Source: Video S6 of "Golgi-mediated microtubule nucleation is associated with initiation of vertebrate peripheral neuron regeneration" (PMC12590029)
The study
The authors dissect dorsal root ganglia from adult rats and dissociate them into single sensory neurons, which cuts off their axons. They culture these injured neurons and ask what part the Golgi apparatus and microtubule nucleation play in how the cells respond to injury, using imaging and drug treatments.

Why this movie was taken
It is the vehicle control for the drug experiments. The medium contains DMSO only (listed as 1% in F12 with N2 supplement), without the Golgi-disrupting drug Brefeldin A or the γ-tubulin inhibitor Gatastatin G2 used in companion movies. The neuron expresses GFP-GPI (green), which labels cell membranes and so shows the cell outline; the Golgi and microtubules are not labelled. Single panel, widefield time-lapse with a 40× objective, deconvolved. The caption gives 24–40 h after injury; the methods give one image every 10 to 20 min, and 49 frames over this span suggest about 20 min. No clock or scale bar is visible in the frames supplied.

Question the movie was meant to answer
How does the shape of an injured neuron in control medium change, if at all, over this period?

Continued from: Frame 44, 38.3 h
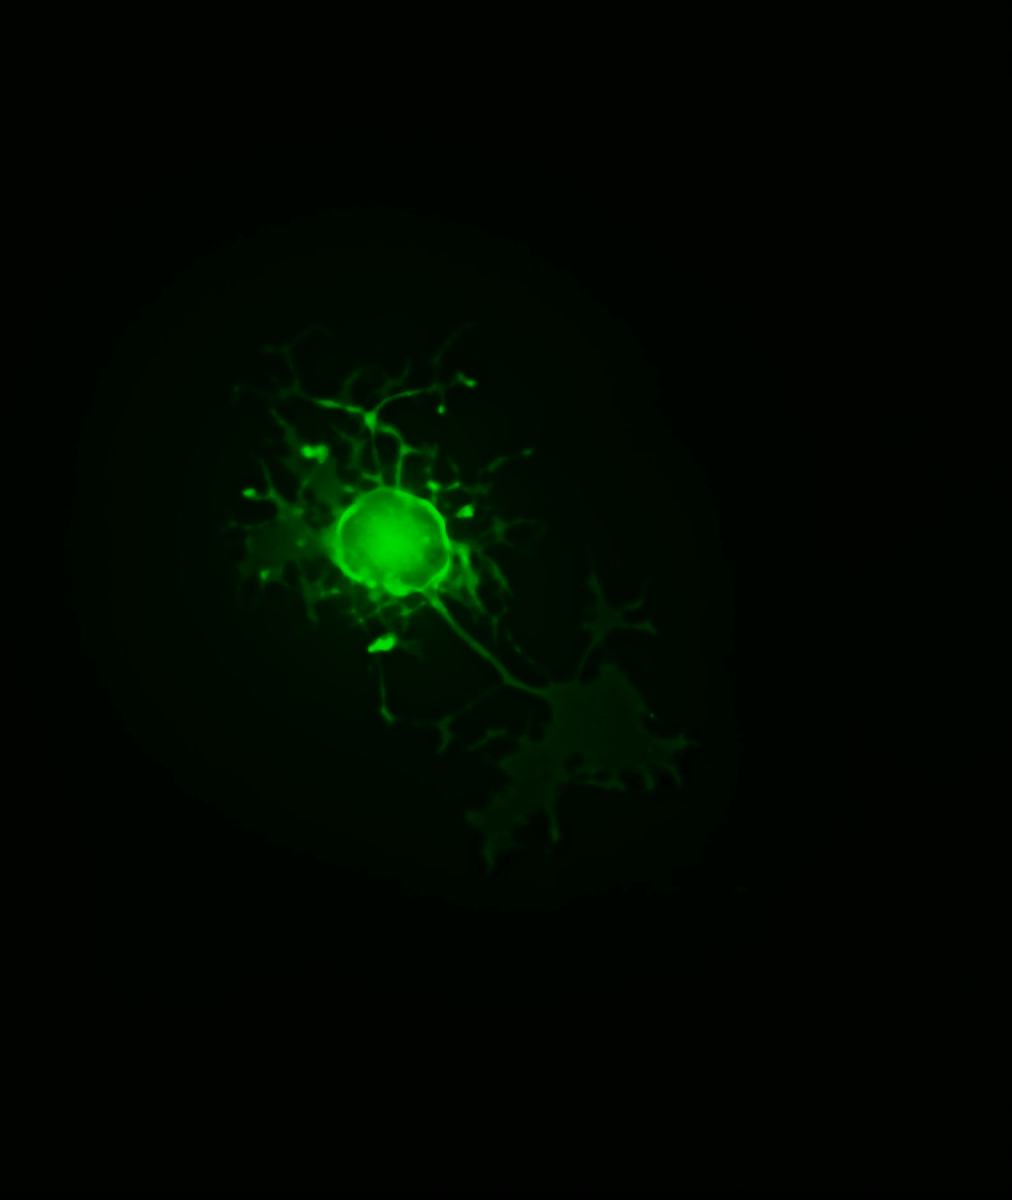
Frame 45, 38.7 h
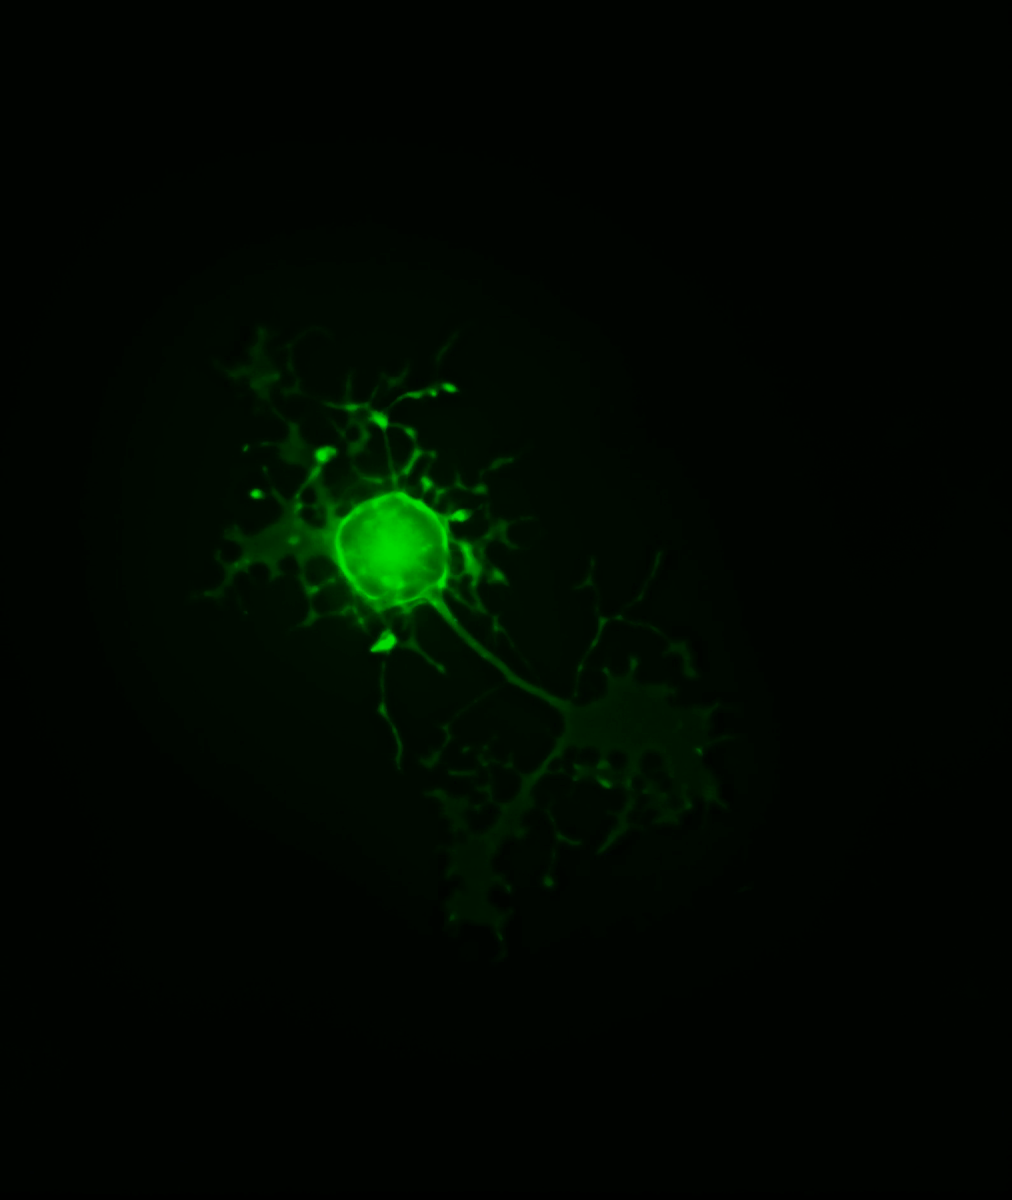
The neuron keeps its leading process and begins to branch it by splitting the growth cone. The middle of the broad sheet withdraws into a scatter of strands and beads, leaving a wide lobe at the end of the shaft and a second lobe, farther out, on a tapering neck. Actin lamella has probably collapsed between two adhesive fronts; microtubules entering both arms could stabilise the fork but cannot be seen. The shaft itself straightens and thickens, consistent with tension and membrane supply. This strengthens its case as the axon, although the star-shaped side branch thins to wiry twigs.

Rival outgrowth is not suppressed. On the opposite side, the new sheet spreads outward and opens into rounded holes, and another sheet fans out beyond the outer network, whose strands become thin and beaded. The strand beyond the fused beads also lengthens. One bright clump that looked isolated now joins the cell body's web through a distinct strand, so not all such clumps are detached remnants.

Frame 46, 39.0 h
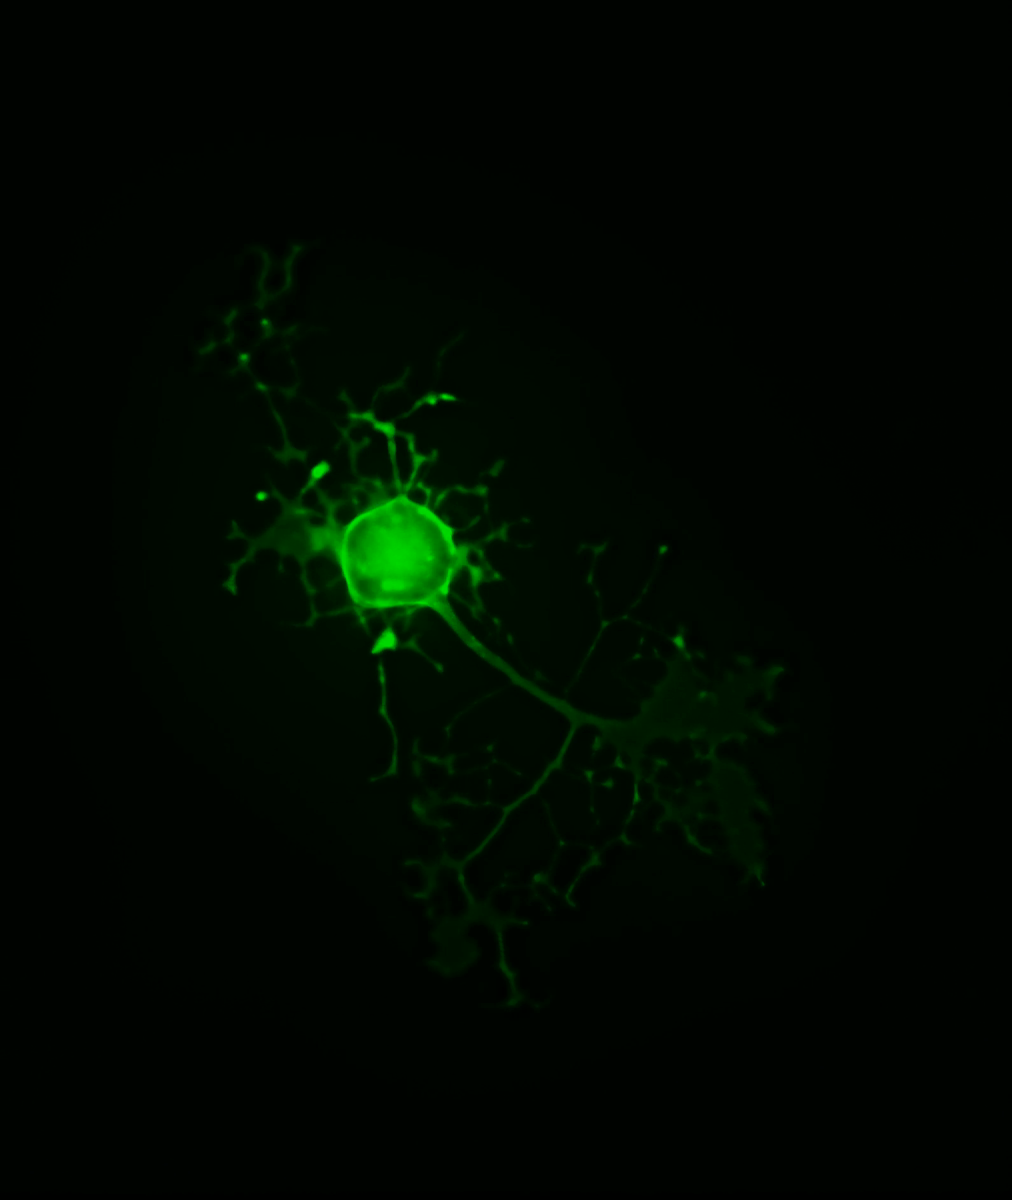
The neuron consolidates the split growth cone into a true branch point, giving its leading process two distinct arms. The rear of the broad lobe narrows into a neck continuous with the shaft, while its front advances and divides into two thin lobes. The other arm thins into a slender shaft with small webs and a new fingered tip farther out. This fits lamella withdrawing behind adhesive fronts, probably around entering microtubules, and supports the earlier idea that the fork would be stabilised.

The cell body turns from round to angular, with corners at the leading shaft and at the outer network's stalk, which thickens as a second strand meets it at the same peak. Both probably pull on the cortex.

The rivals diverge: the opposite sheet withdraws its outer fringe, while the sheet beyond the network breaks into beaded strands that nonetheless reach farther out. The axon candidate strengthens without silencing exploration elsewhere.

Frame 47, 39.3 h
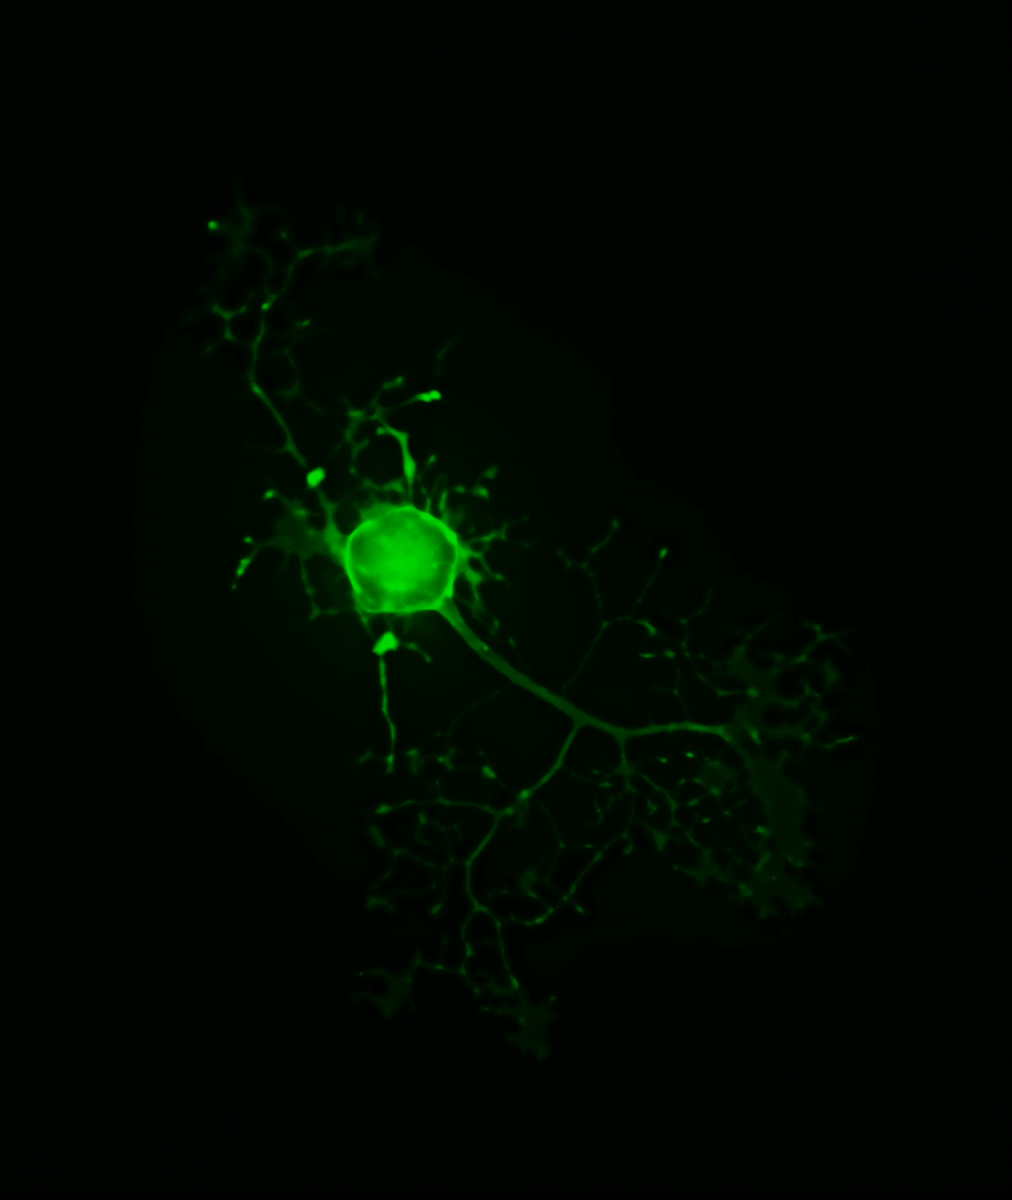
The neuron pushes the leading process farther along both arms and turns another patch of spread growth cone into shaft. The broad lobe near the branch point narrows into a slender shaft with a new side branch, while its thin membrane persists farther out among webs and beads. The other arm gains side branches and carries new fingered sheets beyond its old tip. This repeats the earlier sequence of lamella withdrawing behind an adhesive front, probably as microtubules fill the neck.

The cell body moves with this growth: over the past hour it has shifted about a sixth of its width toward the leading shaft, while the fused beads beside it stay in place. The shaft is therefore probably pulling on it; in migrating neurons, process extension raises membrane tension and triggers cell-body movement (PMC11790904).

A rival strengthens too. The beaded strands beyond the outer network become a smoother, thicker process that ends in fresh fans farther out. Its inner end now nearly meets the bright clump joined to the cell body's web, so that clump may lie on a supply route rather than being a remnant.

The network's stalk draws membrane inward into a swelling near the cell body, the second strand shortens, and their shared peak flattens, suggesting released tension. The opposite sheet's outer arms become beaded and withdraw.

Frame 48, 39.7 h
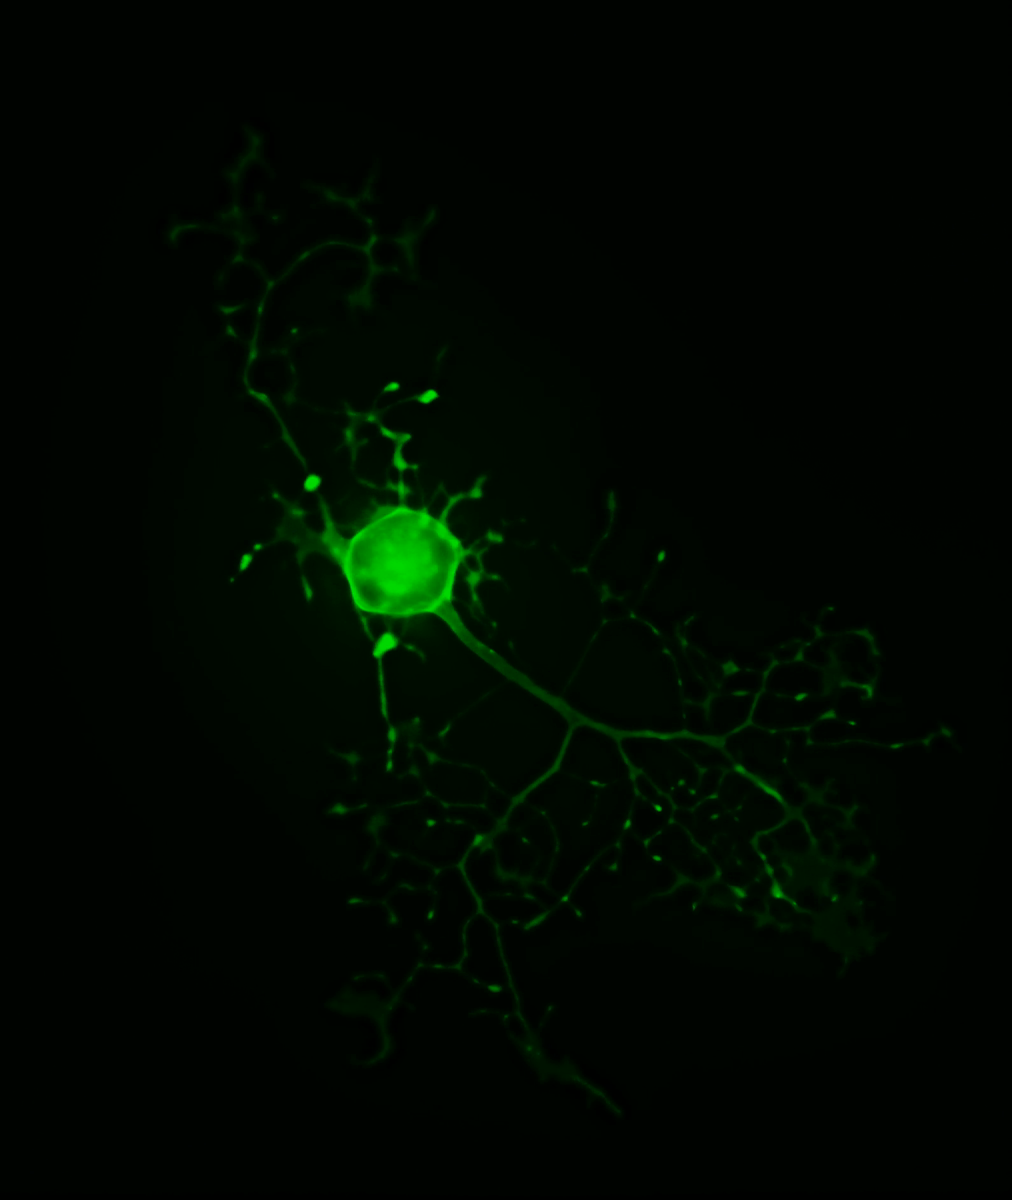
The neuron turns most of its remaining broad growth cone into branched shaft, adding a further fork to the leading process. The first branch point holds almost still while the distal lobe resolves into two arms. One carries looping twigs and a fine tip farther out; the other is a thicker shaft ending in a smaller patch of thin membrane. The shaft nearest the cell body has widened by more than half since 38.3 h, so the proximal tree is gaining material as well as keeping its shape. It is probably supported by microtubules, with actin driving the edge. The other main arm also advances: one terminal fan narrows into a slender, pointed extension, while another side curls.

The rival process extends too, opening new fingered branches beyond its old fans. Its inner end now visibly meets the rounded bright clump, supporting a continuous link to the cell body. The older outer network loses out: its stalk swelling breaks into a kinked, beaded strand and its tips round up, suggesting retraction. The neuron now has one leading, branched process, but a second still competes.

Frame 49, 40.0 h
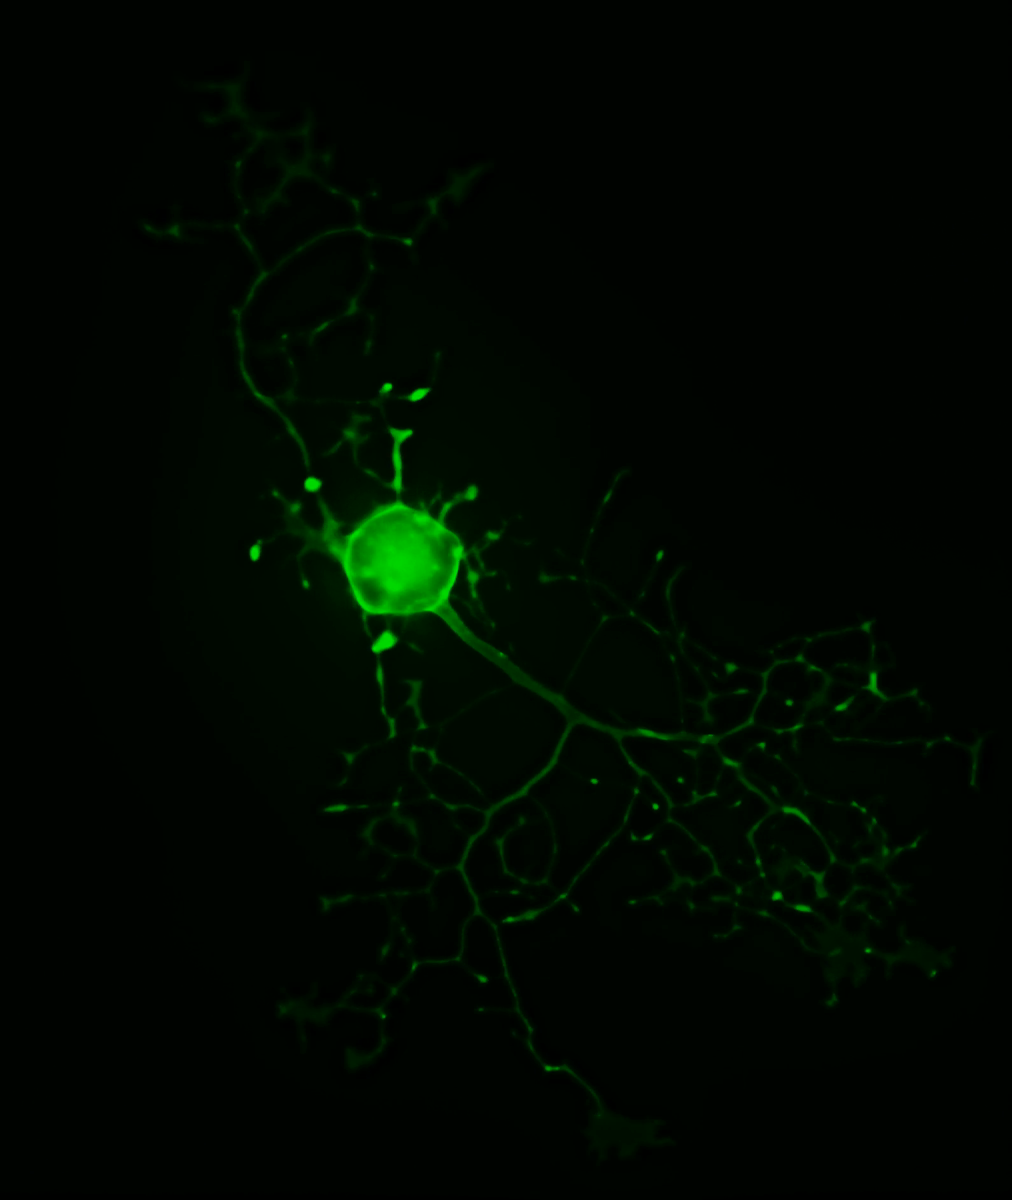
The neuron ends the movie with two long, branched processes, both still extending. The leader's main shaft and first branch point hold their place, supporting the idea of a microtubule-stabilised trunk with actin-driven tips. On one arm, the pointed extension lengthens and reopens into a broad, fingered growth cone, so its narrowing was a phase of advance rather than an end to growth. The other arm's fine tips reach farther, while much of its thin membrane resolves into strands.

The rival pushes out new branches and fans. It now reaches about four and a half cell-body widths, against five and a half for the leader, and has advanced at least as fast since 38.7 h. It is thinner and less branched, but it need not be a loser: dissociated sensory neurons typically grow multiple branched neurites in culture (PMC11850000), so it may be a second axon.

The older network's hub mostly disappears as its kinked stalk straightens into a short rod with a flared end, consistent with tension and withdrawal. Near the cell body, a beaded side process shortens to one rounded bead.

Over 16 h, this undrugged neuron goes from compact to strongly branched after repeated trial outgrowth. The movie cannot show what Golgi or γ-tubulin contributed; that needs the drug comparisons.

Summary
This injured sensory neuron rebuilds processes from its cell body by trial outgrowth followed by selective consolidation. GFP-GPI shows its membrane; actin-driven edges, microtubule-supported shafts and secretory supply are inferred. At 24.0 h the cell is compact, with a scalloped surface and several short processes. Until about 33 h it extends, links and withdraws processes, including a fork whose one arm surges and is lost twice, near 30.0 and 32.0 h. From 33 to 36.3 h the lobed cell body becomes mostly smooth and round, although ruffles return briefly, while thin, branched membrane spreads around it. The cell body also shifts about a quarter of its width toward the fork, then back toward the leading shaft from about 38 h, so its processes probably pull on it. By 37.7 h one shaft carries a large growth cone, and by 38.3 h it leads. From 38.7 to 40.0 h its broad sheets resolve into branched shafts behind advancing tips, while the trunk thickens and, from 39.0 h, the first branch point holds almost still. A second process on the opposite side extends at least as fast over this time. Most short processes near the cell body end as bulbs or withdraw.

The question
In control medium this neuron changes greatly, from a compact, lobed cell at 24.0 h to a smooth, slightly angular cell body with two long, branched processes at 40.0 h, reaching about five and a half and four and a half cell-body widths. The change is uneven: small, reversible processes at 30.7 h, branching all around by 36.3 h, then a clear leader with a broad, splitting growth cone at 38.7 h. The movie answers the question clearly for this cell, but only partly for control neurons in general. In the companion movies, one untreated neuron also grew a long, branched process within about 16 h, whereas one Brefeldin A neuron made only short processes that later withdrew and one Gatastatin neuron kept a short fringe. That fits a normal response in DMSO, but single cells cannot exclude a DMSO effect or establish the roles of Golgi and γ-tubulin. The leader's identity as an axon is unproven, and the rival may be a second axon, since cultured sensory neurons typically grow multiple neurites (PMC11850000).

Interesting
1. The cell body loses its lobes as outgrowth becomes extensive, and an untreated companion neuron also loses a large lobe before it sprouts. Folded membrane may supply new processes, or cortical tension may change. The association is fairly clear in these cells; the cause is uncertain. Membrane-tension measurements and pulse-labelling of surface membrane across many neurons could separate these.

2. Branches arise when broad growth cones open into holes and leave strands, as between 38.7 and 40.0 h. Adhesion points may therefore set branch positions. I am confident of the sequence, but not of the mechanism. Imaging actin, microtubules and adhesion proteins together, on patterned laminin, would test it.

3. Bright bulbs persist near the cell body, and two lie at the inner ends of extended processes at 40.0 h. They may be membrane stores or transport bottlenecks rather than retraction remnants. Continuity is likely for the rival's bulb and less certain for the other. Photobleaching a bulb, tracking cargo through it, or cutting its link to the cell body could test this.

